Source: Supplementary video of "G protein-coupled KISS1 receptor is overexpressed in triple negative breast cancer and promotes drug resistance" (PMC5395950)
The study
The authors measure KISS1R and its ligand kisspeptin in triple-negative breast tumours, and use cultured breast cell lines to test what KISS1R signalling does to cell behaviour and to the response to doxorubicin.

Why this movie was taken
It belongs to the scratch (wound healing) assay. SKBR3 cells, an ERα-negative human breast cancer line with very low KISS1R of its own, stably carry either FLAG-KISS1R or the empty pFLAG vector (control). A cell-free strip is scratched through the cell layer and watched on an automated Olympus IX-81 microscope. The image is greyscale transmitted light, with no fluorescent marker. Two fields are stacked, top and bottom, presumably one per cell line; the frames have no labels, so which is which is not stated. Medium is probably with 10% serum (the figure also has serum-free conditions). The methods give one image every 15 min for 24 h, which fits the 97 frames. No clock or scale bar is visible.

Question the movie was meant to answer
Does expressing KISS1R affect how cells move into the scratch over 24 h, compared with vector control?

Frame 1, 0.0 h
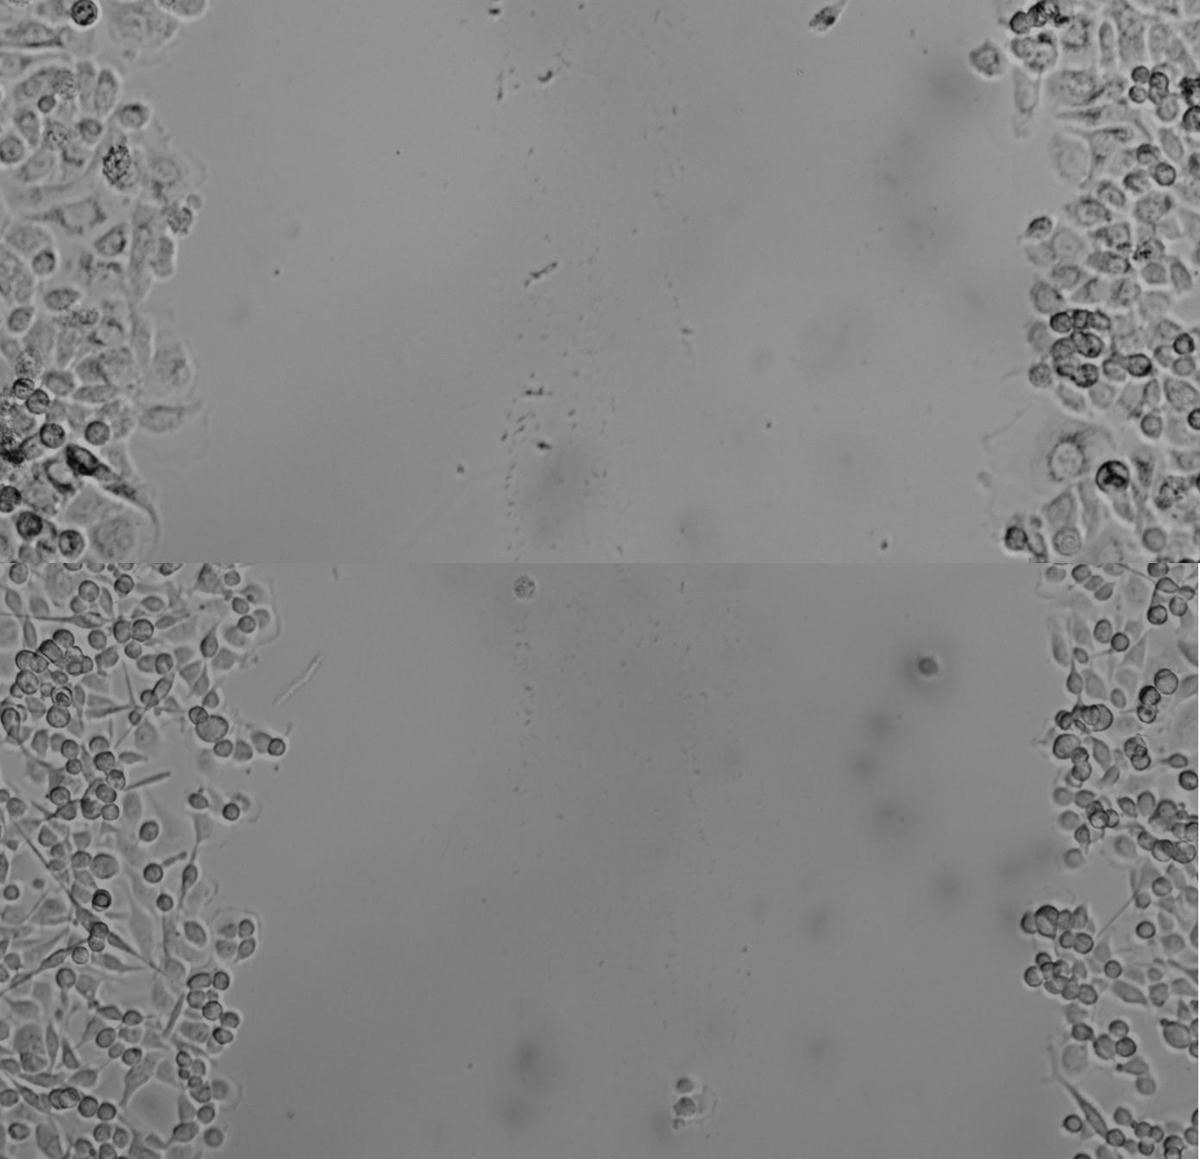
Two sheets of SKBR3 breast cancer cells face a freshly cleared strip, and the assay asks how each line moves into it. Losing neighbours frees edge cells from contact inhibition. They normally polarise, push out Rac- and actin-driven lamellipodia, grip the substrate through integrins and pull forward, either as a joined sheet or as single cells. Over 24 h, division can also help fill a gap. KISS1R is a Gq/11-coupled receptor; in other breast cancer work it signals through β-arrestin and ERK, transactivates EGFR and promotes a mesenchymal-like, invasive state. SKBR3 has little of its own, so the vector line gives the baseline.

Both gaps are still open, with only a few stray cells or remnants inside, so closure has barely begun. The lines already differ in organisation. Cells in the upper field are mostly broad, flat and closely packed, and one large cell at the right margin spreads a thin lamella into the gap. Cells in the lower field look smaller and looser: many are rounded, weakly spread or perhaps dividing, others spindle-shaped with long processes and bare substrate between them. That suggests weaker cell–cell adhesion, and the lower field is probably the KISS1R line, but shape alone cannot establish this.

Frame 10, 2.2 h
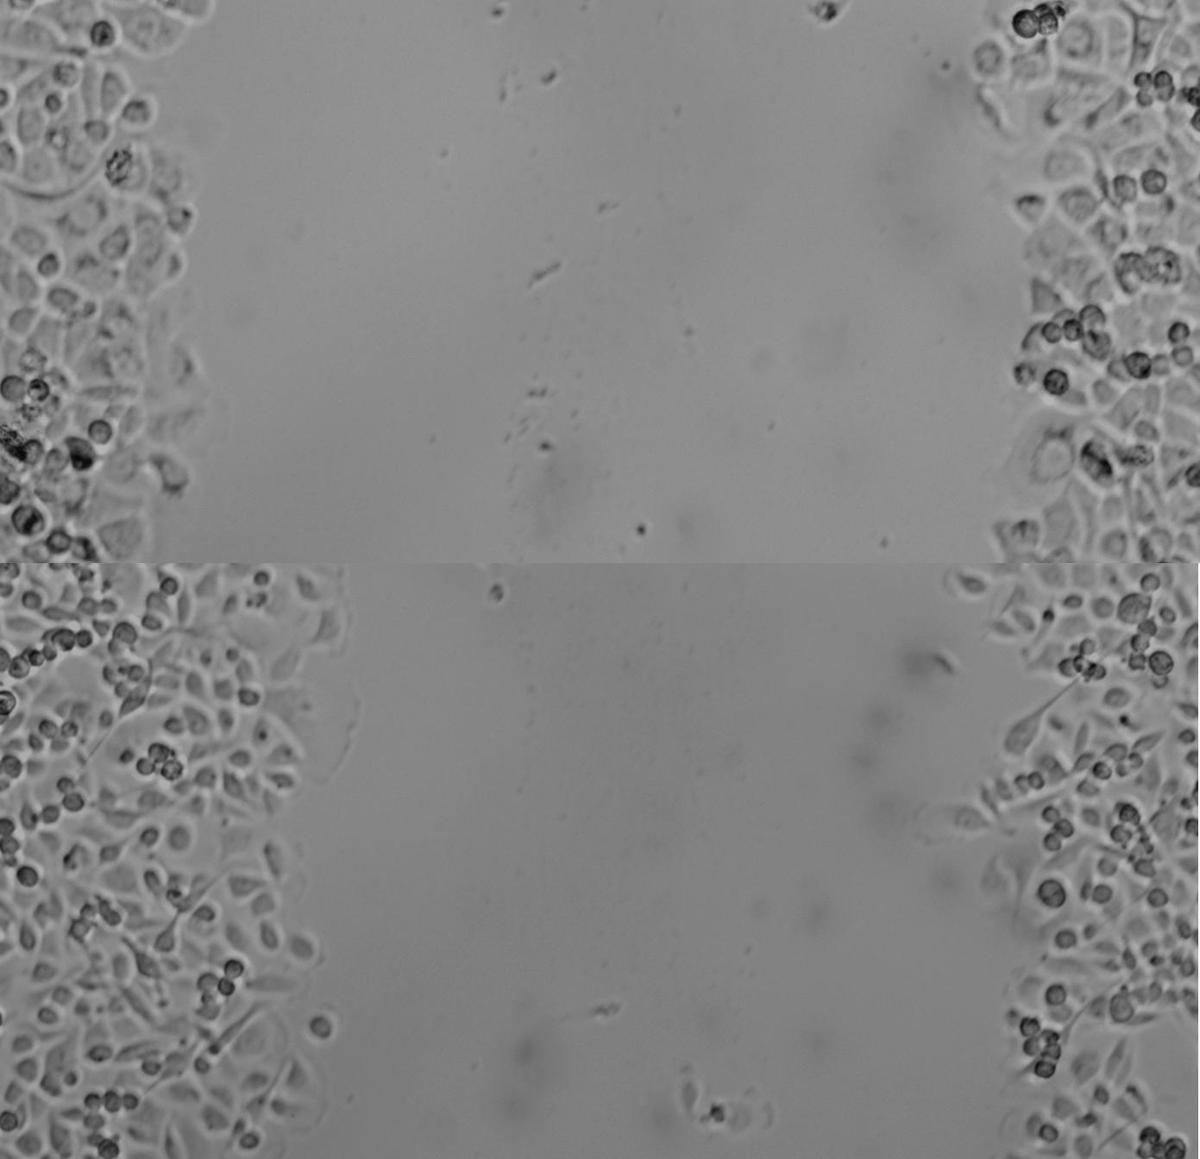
The lower line has started migrating, while the upper line has mostly rearranged in place. Lower-field cells first flattened, many within half an hour, and then both margins moved inward by a few cell widths. On the left margin, edge cells extend a broad, thin lamella. On the right, a teardrop-shaped cell leads with its body and drags a long tail, which suggests front-rear polarity with slow release of rear adhesions. Neighbours follow in a loose, uneven front.

Rac-driven actin assembly probably powers these lamellae, with myosin pulling the bodies forward. Two hours is too short for division to explain the advance, so spreading and crawling must account for most of it. Upper-field cells also spread and change shape, but their margins barely shift, so exposure to free space alone is not enough to drive equal movement.

The early rounding now looks partly like incomplete spreading after handling, which weakens my adhesion argument. The lower field's faster start fits a pro-migratory receptor, though its identity remains unproven.

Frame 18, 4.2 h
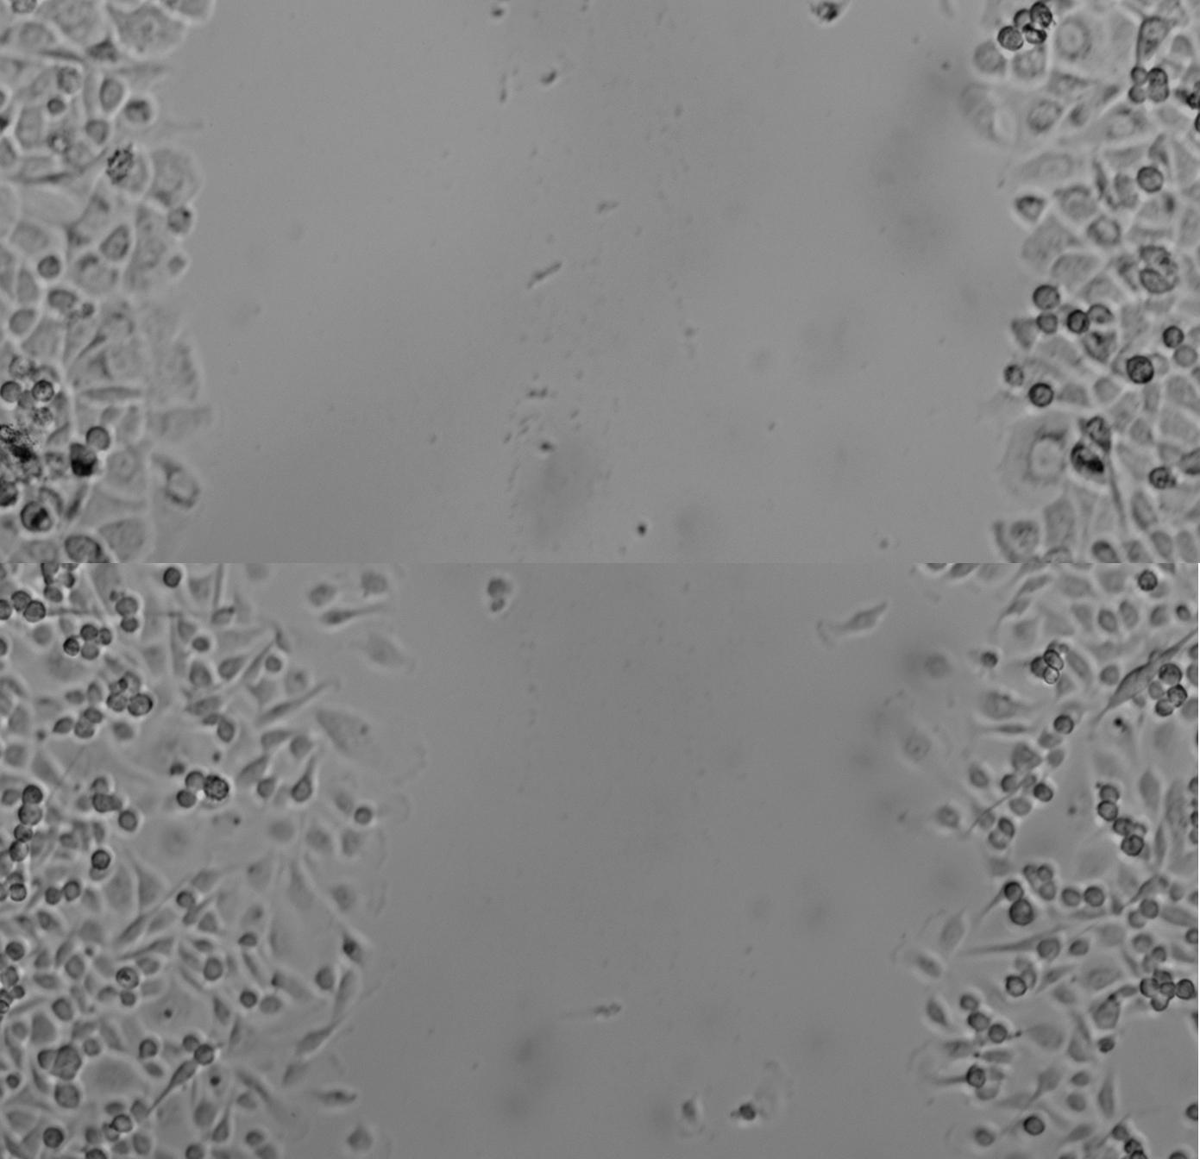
The lower line keeps crawling, and its front is breaking up into individually moving cells. The broad cell on the left margin keeps its lamella for the whole two hours while its nucleus moves forward behind it, so protrusion is being turned into real displacement. Just above it, cells stretch out and then separate from the front. On the opposite side, one cell leaves its neighbours and moves into the gap with a fan-shaped front and tapered rear.

Gaps widen between cells behind the left front, which suggests existing cells are spreading out rather than being pushed forward by growth. Weak or short-lived junctions, probably with fast adhesion turnover, would explain this. Many lower-field cells are still rounded, too many to be mostly mitotic, so recovery from handling cannot explain all the rounding.

Upper-field edge cells also protrude, including a newly spread pair on the right margin, but the sheet barely advances. Their limit therefore seems to be sustained traction or release from neighbours, rather than an inability to protrude.

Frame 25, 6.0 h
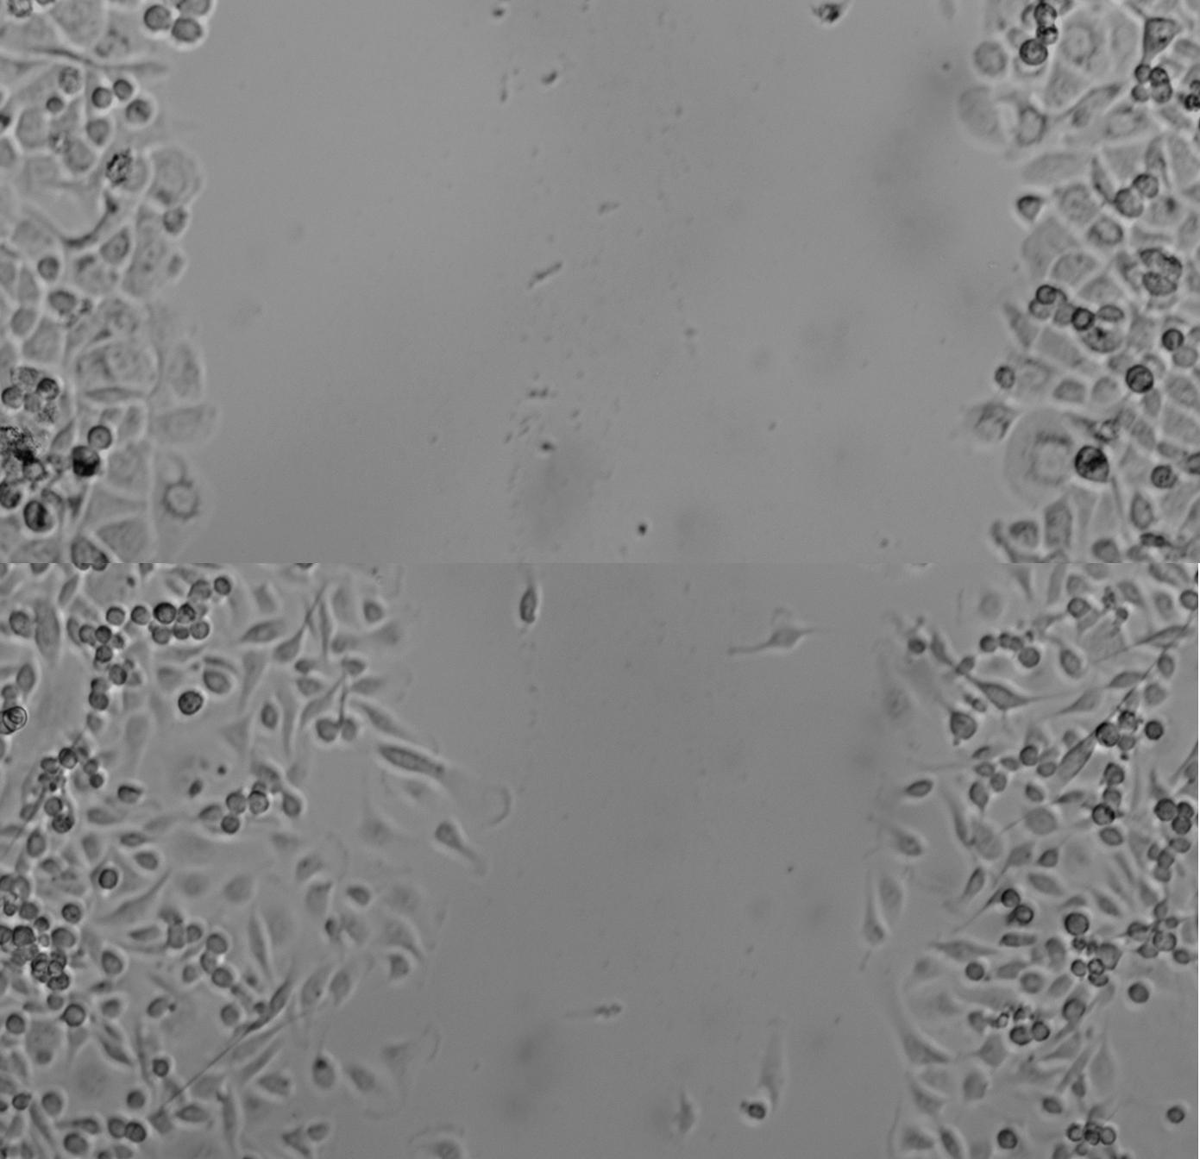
The lower line keeps closing its gap through single-cell crawling, now from both sides, while the upper line divides without advancing. On the lower left, the broad leader narrows into a spindle behind its lamella and pulls steadily forward, consistent with actin-driven protrusion coupled to myosin contraction. Beside it, a cell that was rounded at 4.2 h spreads, becomes teardrop-shaped and crawls several of its own diameters into the gap. At least some rounded cells are therefore in a reversible, weakly attached state rather than dead or mitotic. An isolated cell off the right front also moves on without neighbours, reshaping its processes, so this motility does not need a sheet.

At the upper left margin, a flat edge cell rounds up by about 4.8 h and splits by 5.5 h into two strongly blebbing bodies, which smooth into two round daughters by 6.0 h. A smaller neighbour rounds at 4.5 h and splits by 5.2 h in the same way. Polar blebs commonly accompany cytokinesis, when the tightening ring raises pressure (PMC6933522). That margin still barely moves, so dividing cells are not pushing it forward, and the difference between the lines remains mainly one of motility.

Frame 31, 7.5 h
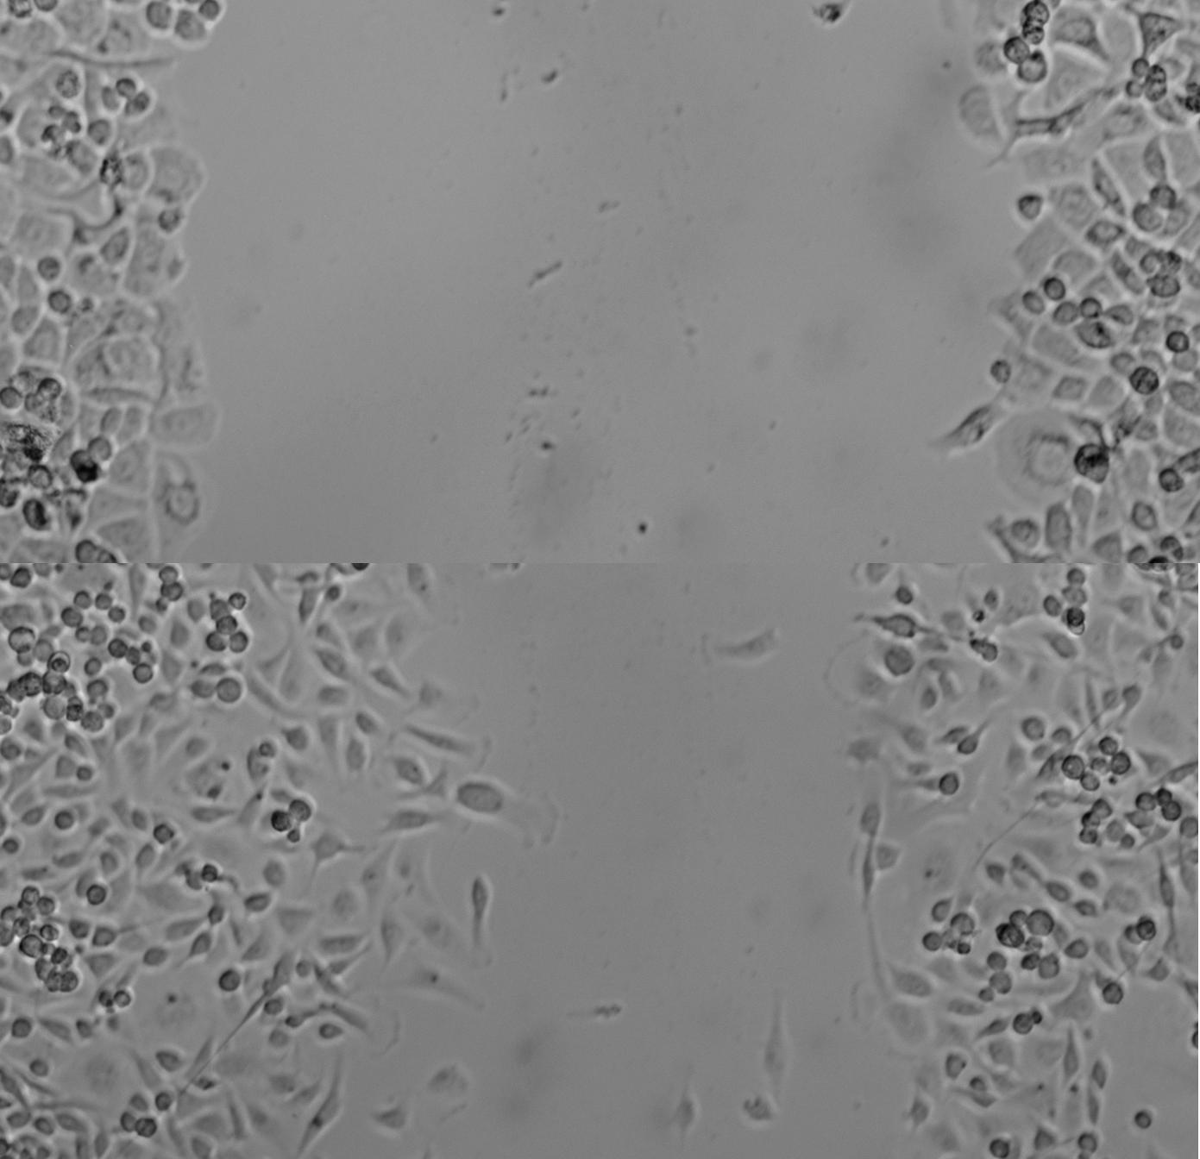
The lower line keeps invading, but its cells now steer independently. The leader on the left margin keeps its lamella and pulls its nucleus forward even further than its leading edge advances. By 6.8 h its stretched spindle has shortened into a thick oval, probably as myosin contraction and rear adhesion release bring the body forward. The teardrop cell below it instead turns and slides largely along the margin as a thin spindle, so free space does not strictly dictate direction. The isolated cell in the gap withdraws its long trailing process and becomes a broad crescent as it moves further out, consistent with lamellipodial crawling without neighbours.

The upper sheet still holds its line, although one right-margin cell elongates and begins to pull outward. That line can therefore polarise, but rarely does so; cohesion or weak promigratory signalling could explain this. The two daughters at the upper left margin start to flatten against each other from about 7.2 h, so they rejoin the edge as spread cells without carrying it forward.

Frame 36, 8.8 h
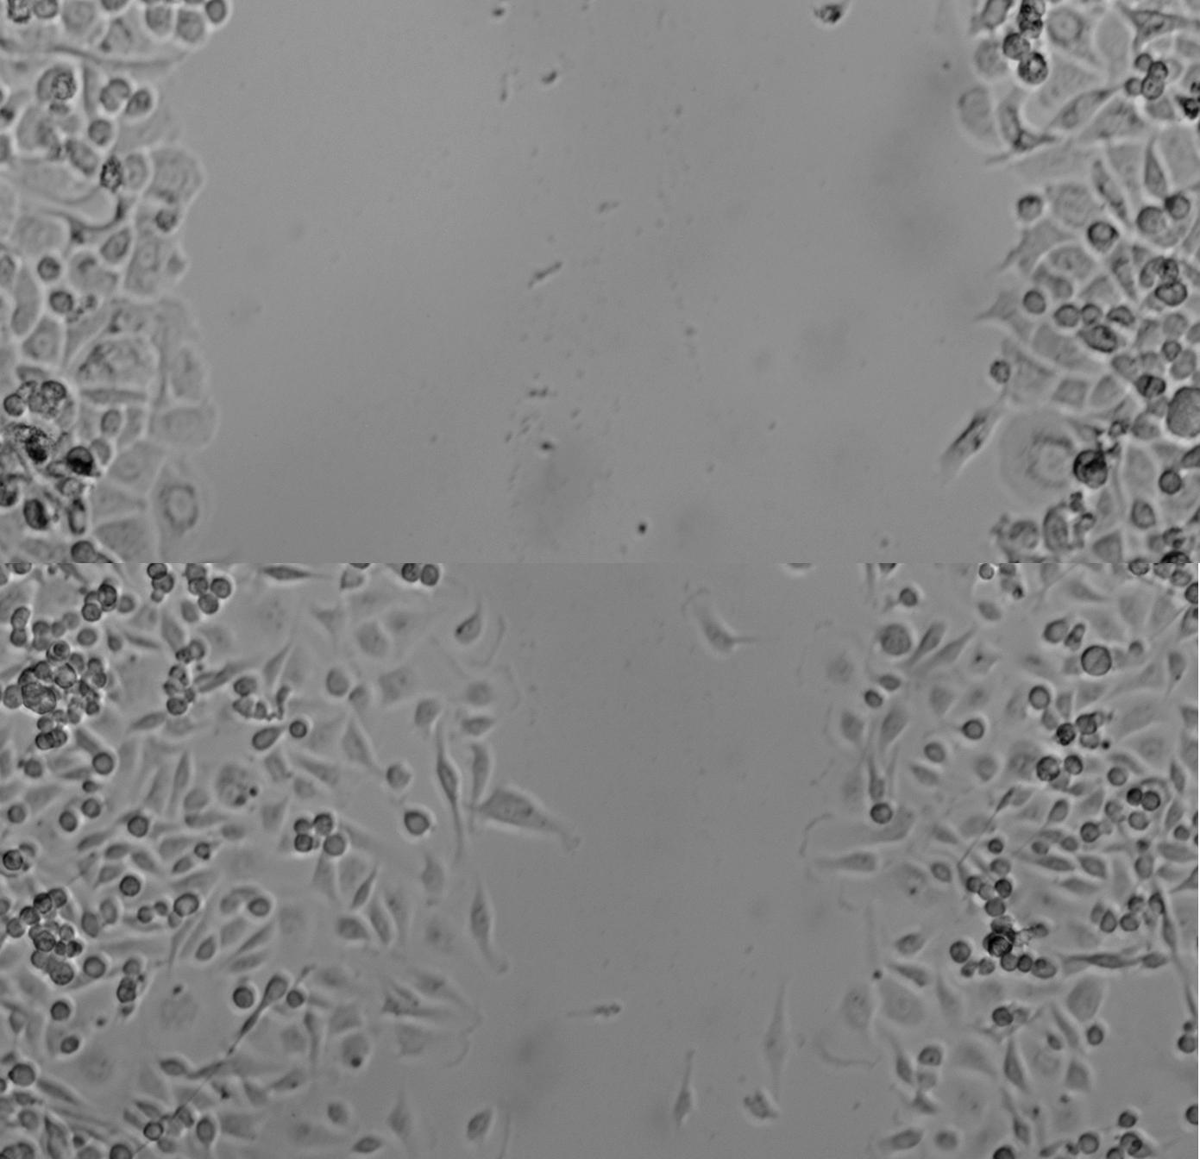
The lower line keeps narrowing its gap, with the right margin now contributing clearly. There, the long spindle lying along the edge slides up it and tucks in behind the front by 8.2 h, while the rounded cell beside it opens a new broad lamella toward the gap from 8.0 h, probably through a fresh site of Rac activity. Leading therefore passes to a neighbour as the spindle moves off. A second lamella opens farther down this edge.

The left leader changes gait: its fan narrows to a point while its nucleus again gains more ground than its front. Protrusion is therefore slowing, while contraction probably still pulls the body up. Two cells behind it stretch along the margin, and the former teardrop cell hardly moves, so persistence varies from cell to cell. The isolated cell crosses farther toward the opposite margin with a broad front and trailing tail, having restored front-rear polarity alone.

The upper line still does not advance. Its outward-pulling right cell merely pivots, and edge spikes nearby gain little ground. The two upper-left daughters are now pale, flat, polygonal cells within the edge, as expected after a completed division.

